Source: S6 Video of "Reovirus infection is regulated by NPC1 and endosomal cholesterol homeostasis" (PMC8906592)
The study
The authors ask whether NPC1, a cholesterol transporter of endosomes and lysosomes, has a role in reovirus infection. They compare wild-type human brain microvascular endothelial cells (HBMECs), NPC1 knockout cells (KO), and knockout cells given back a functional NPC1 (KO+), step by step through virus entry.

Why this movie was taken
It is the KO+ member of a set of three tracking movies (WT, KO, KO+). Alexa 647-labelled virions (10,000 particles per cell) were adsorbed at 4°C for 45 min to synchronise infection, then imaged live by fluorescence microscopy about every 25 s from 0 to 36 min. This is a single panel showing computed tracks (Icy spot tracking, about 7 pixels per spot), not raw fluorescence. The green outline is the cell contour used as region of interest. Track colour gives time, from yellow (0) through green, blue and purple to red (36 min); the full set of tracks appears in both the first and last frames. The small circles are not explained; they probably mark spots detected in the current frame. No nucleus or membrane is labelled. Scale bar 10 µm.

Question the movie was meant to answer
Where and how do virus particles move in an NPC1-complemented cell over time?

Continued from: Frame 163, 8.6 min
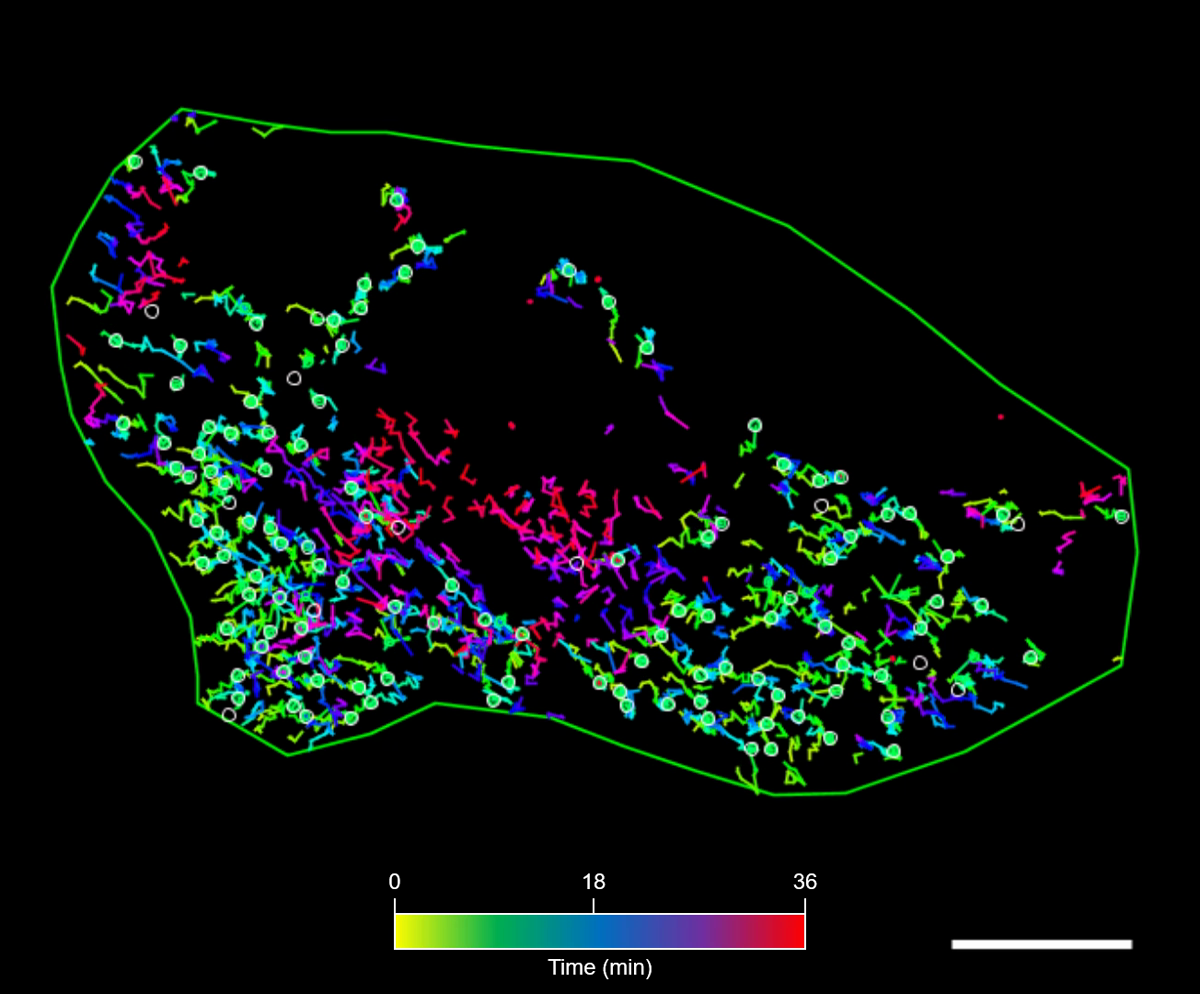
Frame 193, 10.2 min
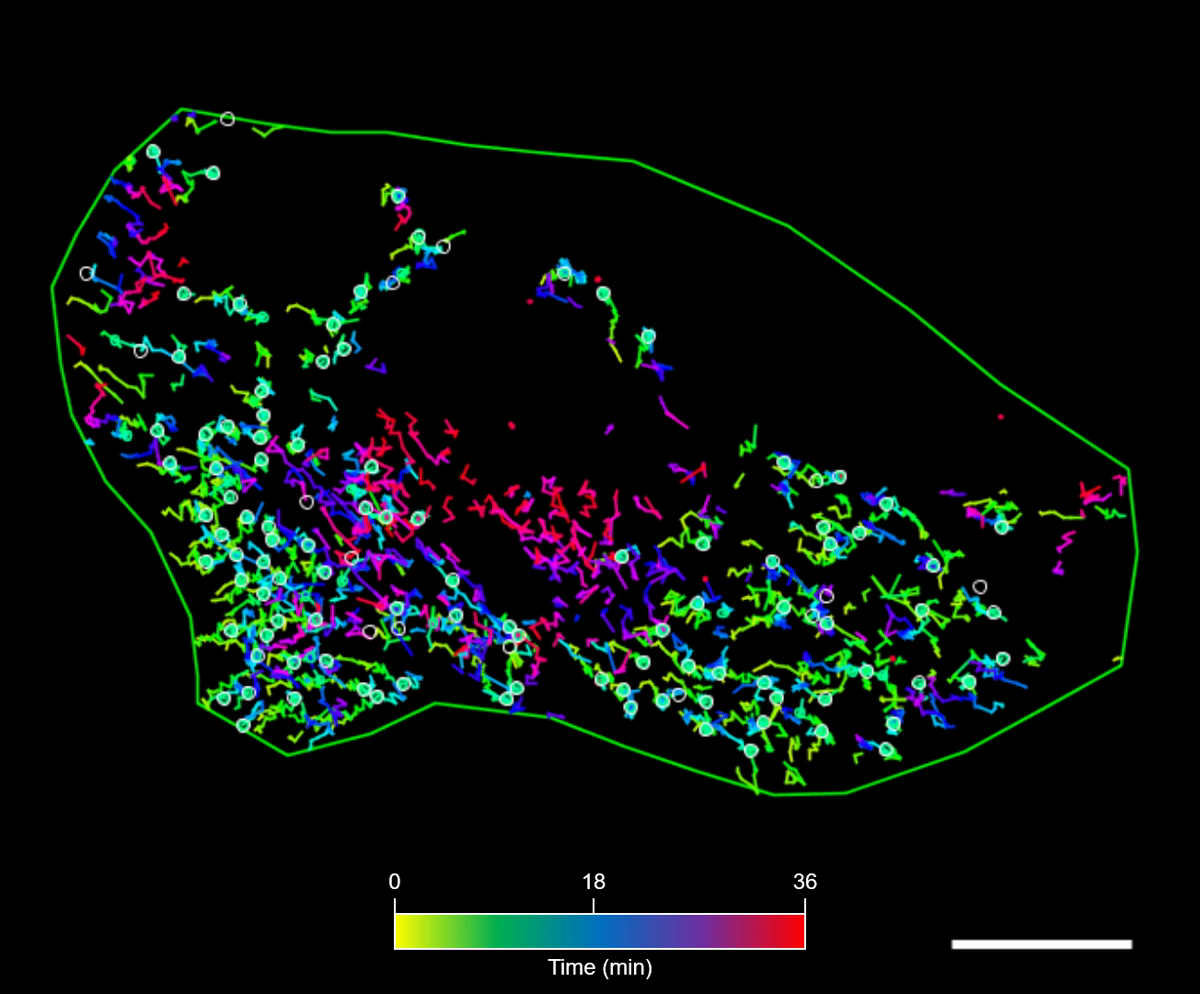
Most virions still make sub-micrometre moves without converging on the cell centre, but a few in the denser lobe now show local inward movement. One appears to jump about 1.5 µm toward the cell middle by 9.1 min, then stays put. Another moves a similar distance toward the bridge between the lobes, in small steps over the whole interval. Virions on the opposite side mostly shift less than 0.7 µm, so shared drift does not explain these moves. Brief endosome transport on microtubules, with long pauses, is a plausible cause, but cortical actin could also drag surface-bound virions this slowly.

The edge of the late-track zone beside the denser lobe now holds a small group of particles. One seems to enter about 1 µm farther inward by 9.1 min and remains there. Its route from the periphery is still unseen, and the zone's middle stays nearly empty. In the other lobe, individual virions move both inward and outward, so any transport remains sporadic.

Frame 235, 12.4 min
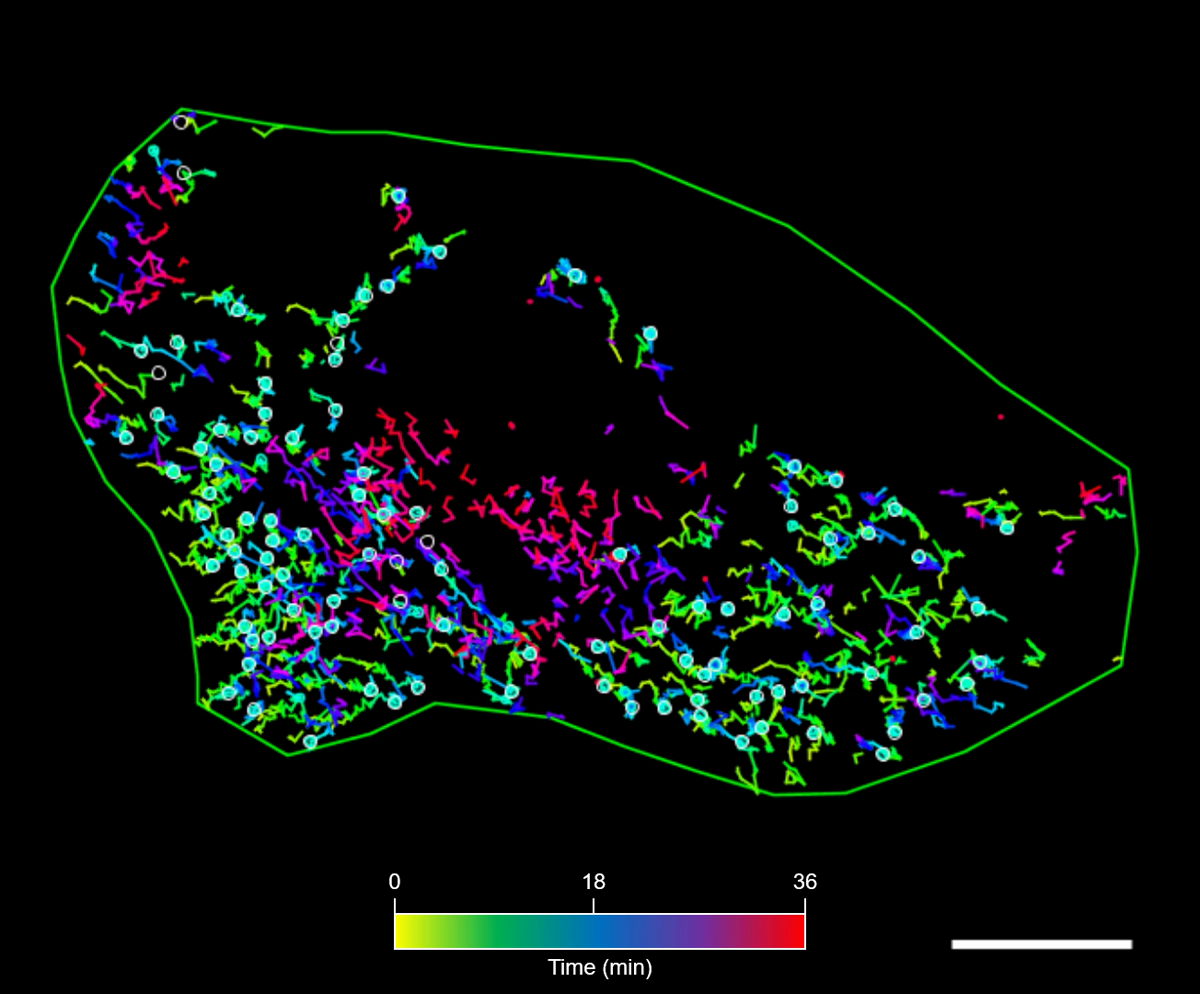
A small group of virions is now held at the edge of the late-track zone, while most others still move less than 1 µm. Four particles there persist throughout, each ending within about 0.8 µm of where it began, as expected for cargo in slow or tethered endosomes. In the raw recording of this cell, the denser lobe's inner side raises its share of virion fluorescence only from about 18 to 21%, so any delivery is still slight, and the zone's middle stays nearly empty.

In the other lobe, detections below the resting rounded cell fall from 30 to 25, although that part keeps about 30% of the fluorescence. Several virions probably now share one unresolved spot, as when they collect in common endosomes, rather than having left. Three virions near this lobe's outer end shift about 0.9-1.3 µm inward while neighbours move little or slightly outward, so shared drift alone is a poor explanation. Brief endosomal carriage is plausible, but cortical actin pulling surface-bound virions could also account for net speeds near 0.01 µm/s.

Between the lobes, one particle appears to advance about 1 µm toward the bridge while another slips back nearly as far toward the denser lobe, so movement along this route remains bidirectional.

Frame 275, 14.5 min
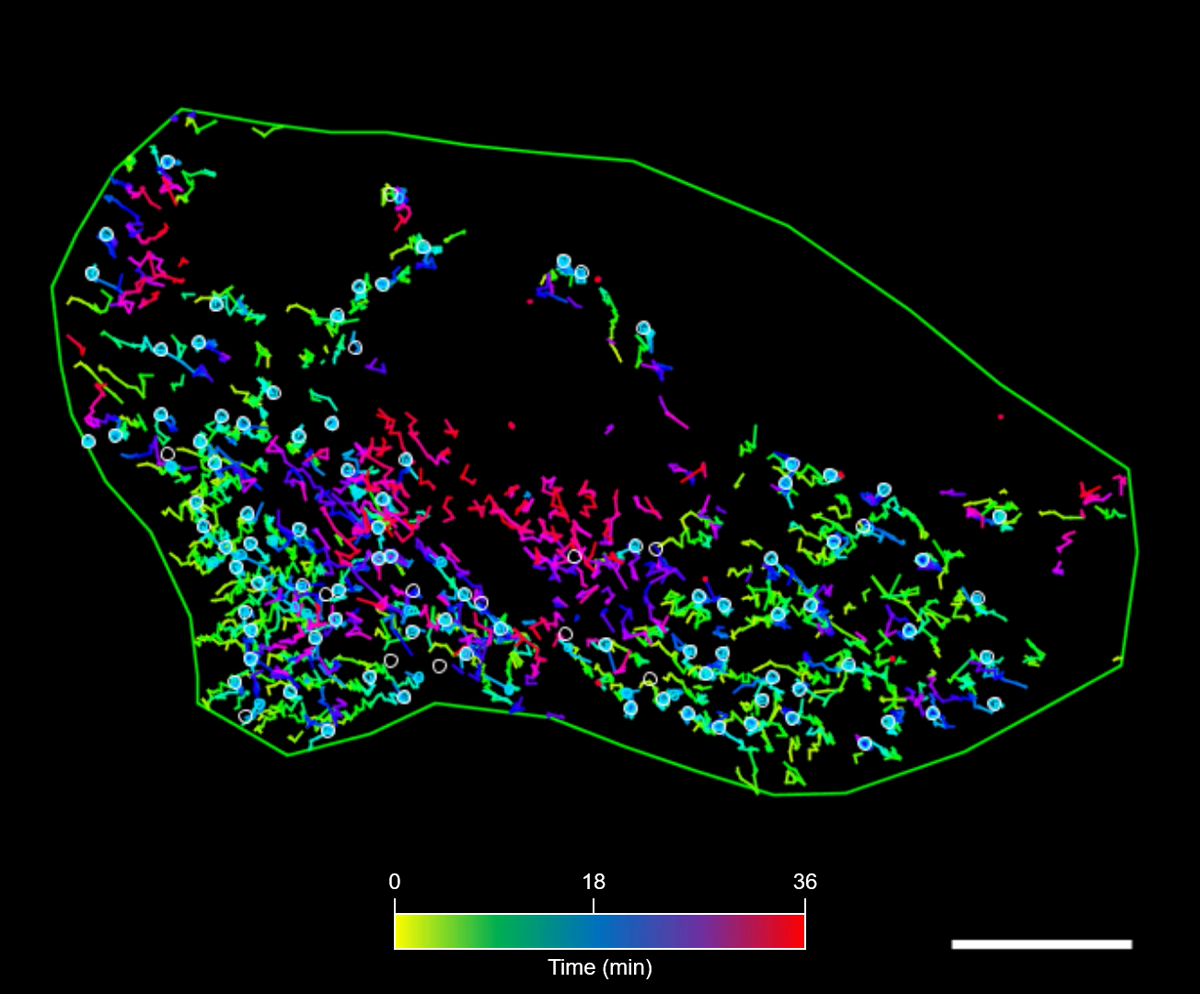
The denser lobe now begins to pass virions inward as a population. In the raw recording of this cell, its outer part falls from about 33 to 27% of the virion fluorescence since 12.4 min while its inner side rises from 21 to 28%; the other lobe hardly changes. Endosomes moving inward would do this, and a small cell shift would not, because the two parts change in opposite directions.

Individual movements agree. Particles in the other lobe and on the opposite side mostly shift about 0.3-0.6 µm the same way, yet two near the denser lobe's outer margin go 1.1-1.3 µm the other way, toward the interior. One covers its distance by 13.1 min, then stops; the other creeps. Deeper in, a virion seems to wait until about 13.5 min, then advance nearly 2 µm toward the bridge. Intermittent endosome transport on microtubules would fit, though actin-dragged surface virions remain possible.

In the other lobe, movement has no common direction: one virion steps inward about 1.5 µm, while another goes nearly 2 µm toward the edge. The untracked detection in the late-track zone's middle does not show delivery.

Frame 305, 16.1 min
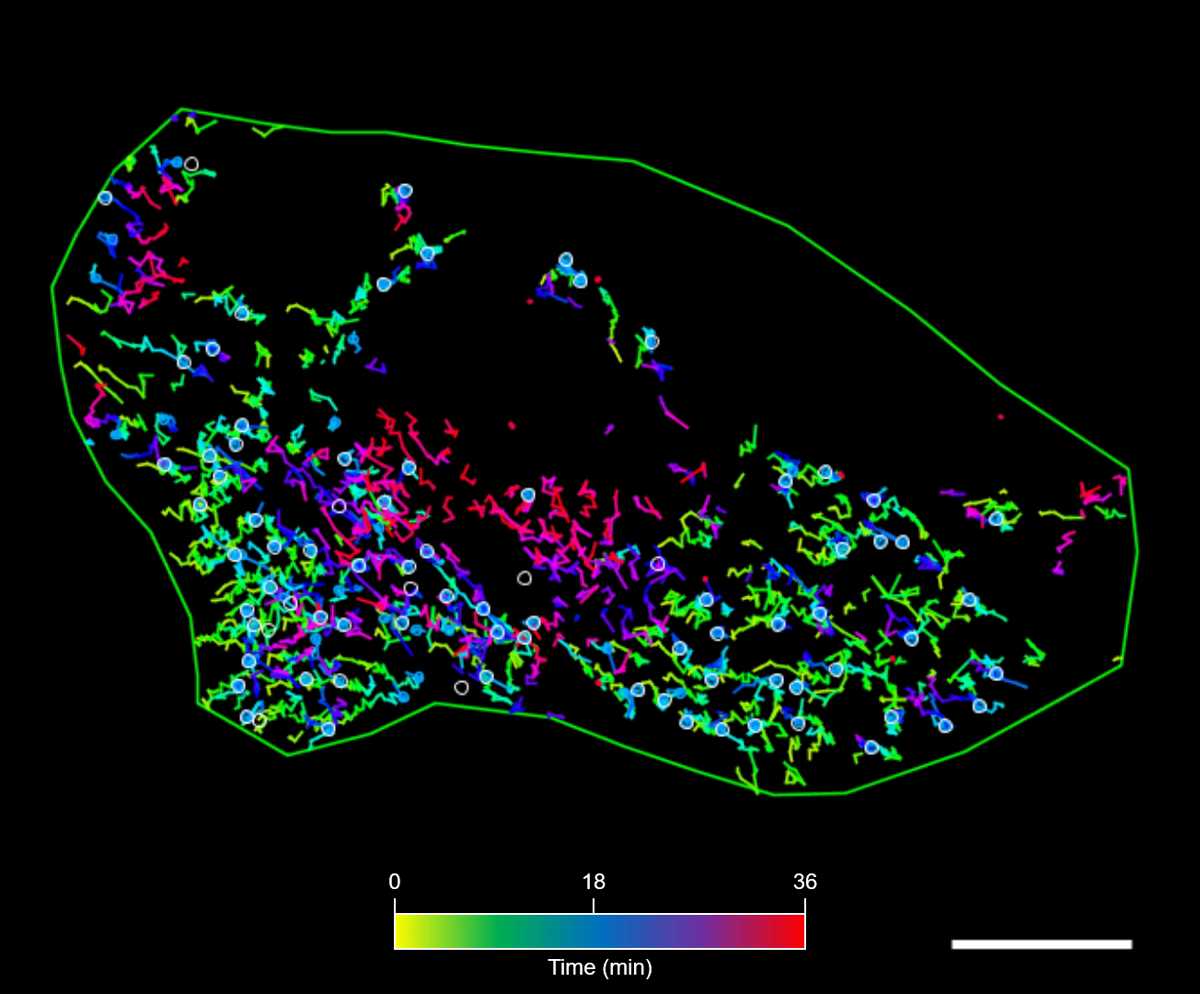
Reovirus in the denser lobe is now clearly shifting inward, although the other lobe has barely started. In the raw recording of this cell, the denser lobe's outer part drops from about 27 to 23% of the virion fluorescence since 14.5 min and its inner side climbs from 28 to 34%, so this side now holds more label than the periphery it came from. The other lobe's lower part slips from 28 to 24%.

A few virions show the movement directly. On the side of the denser lobe nearer the track-poor area, two marginal virions creep inward about 1-1.5 µm, while most on the opposite side of the cell move less than 0.8 µm. Deeper in, another appears to advance about 2 µm toward the bridge in a minute. Endosomes carried in short runs would fit, but actin-dragged surface virions remain possible, and in the other lobe moves of about 1 µm still go both inward and outward.

A tracked particle now persists in the middle of the late-track zone from 15.6 min, barely moving. It has no visible path from the periphery, so it may be early delivery or a virion coming into focus.

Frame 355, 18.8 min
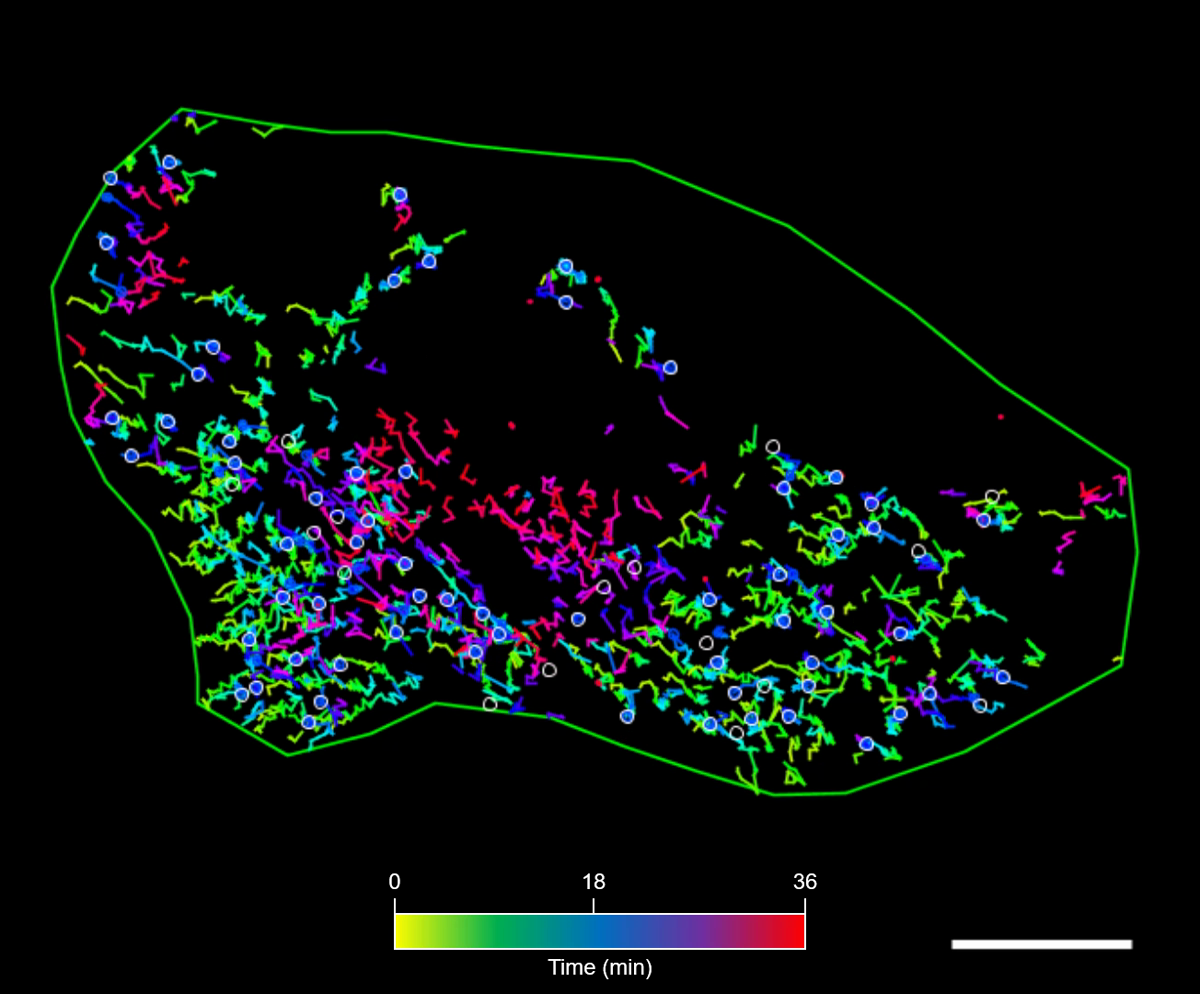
Reovirus in the denser lobe has now largely drawn inward. In the raw recording of this cell, the lobe's outer part falls from about 23 to 15% of the virion fluorescence since 16.1 min, and its inner side rises from 34 to 43%, forming a chain of bright clusters along the late-track zone. This is what endosomal delivery would produce. Circled detections understate it: outer ones fall from about 21 to 15, while inner ones stay near 15 because the clusters contain virions too close to separate.

Transport of single particles still looks sporadic. Three virions lined up toward the bridge each shift less than about 0.3 µm, as tethered endosomes or surface-held particles would. In the other lobe most moves remain under 1 µm, though its lower part has slipped from 24 to 21% of the signal. On the opposite side, one virion bordering the track-poor area barely moves until 17.9 min, then appears to travel nearly 2 µm within a minute. A short microtubule run would fit, though the tracking link there is uncertain.

The particle in the middle of the late-track zone is last detected at 17.5 min. Detection loss alone cannot show uncoating.

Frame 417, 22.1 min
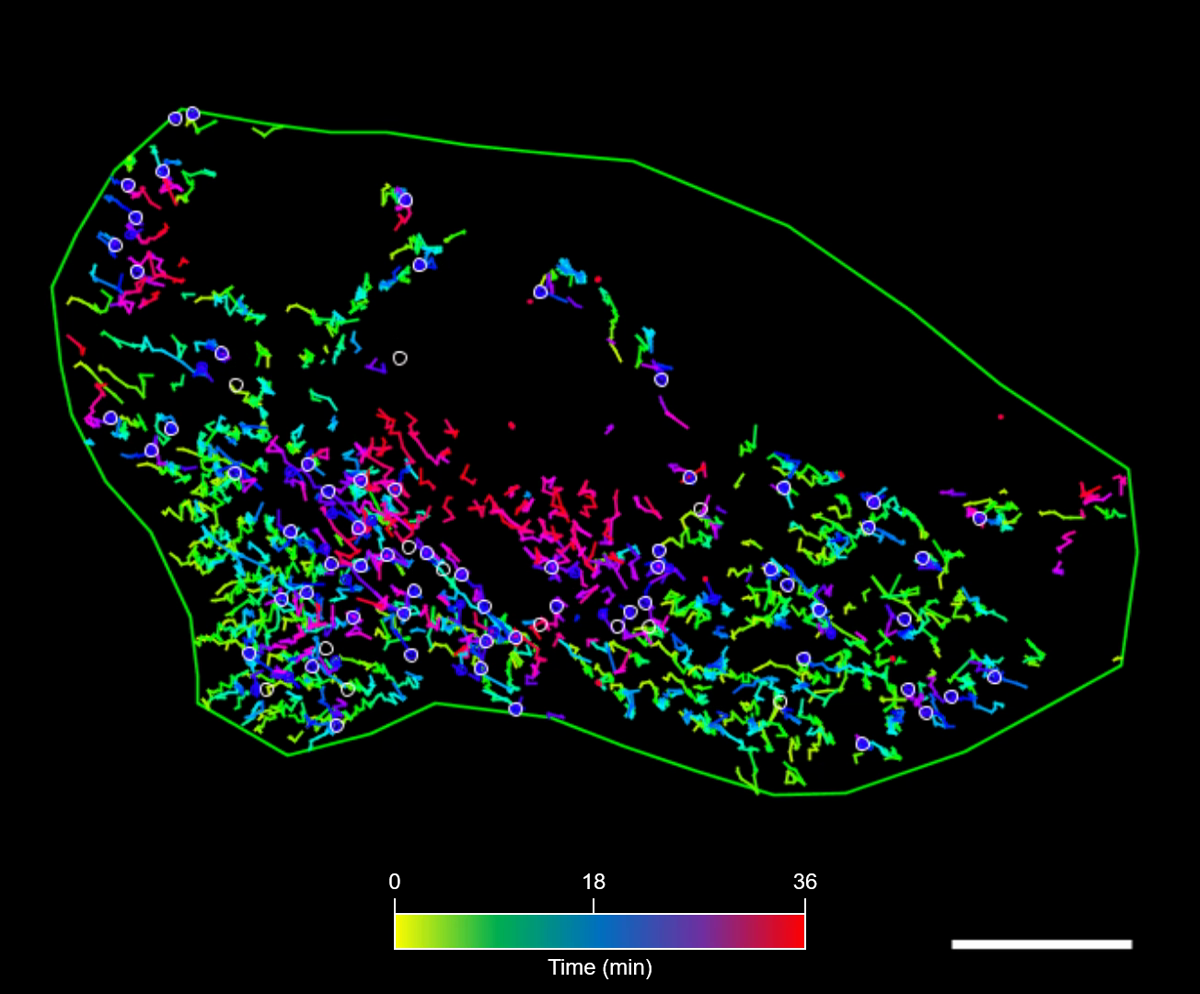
Reovirus is now redistributing inward in the other lobe, several minutes after the denser one. In the raw recording of this cell, this lobe's lower part falls from about 21 to 13% of the virion fluorescence, while a diffuse patch on its side facing the late-track zone grows from 20 to 31%. Circled detections follow: about a dozen in the lower part near the bridge at 18.8 min leave only a few at 22.1 min, and others build up on the inner side from about 20.4 min. Opposing changes in two parts of one lobe fit endosomal delivery better than fading or detachment.

Individual virions cannot be traced across that gap, since microtubule runs of several micrometres between frames would break the tracking links. A row of detections at the late-track border at 21.6 min has mostly gone by 22.1 min, but the inner patch itself stays bright, so that flicker is probably the tracker failing to separate crowded virions.

Detections also increase at the denser lobe's far margin. Brightfield shows a rounded cell that has moved into the outlined area there, and many of the marks lie on it, so they say little about entry into this cell. A recurrent particle in the track-poor area has no track, so it does not show nuclear entry.

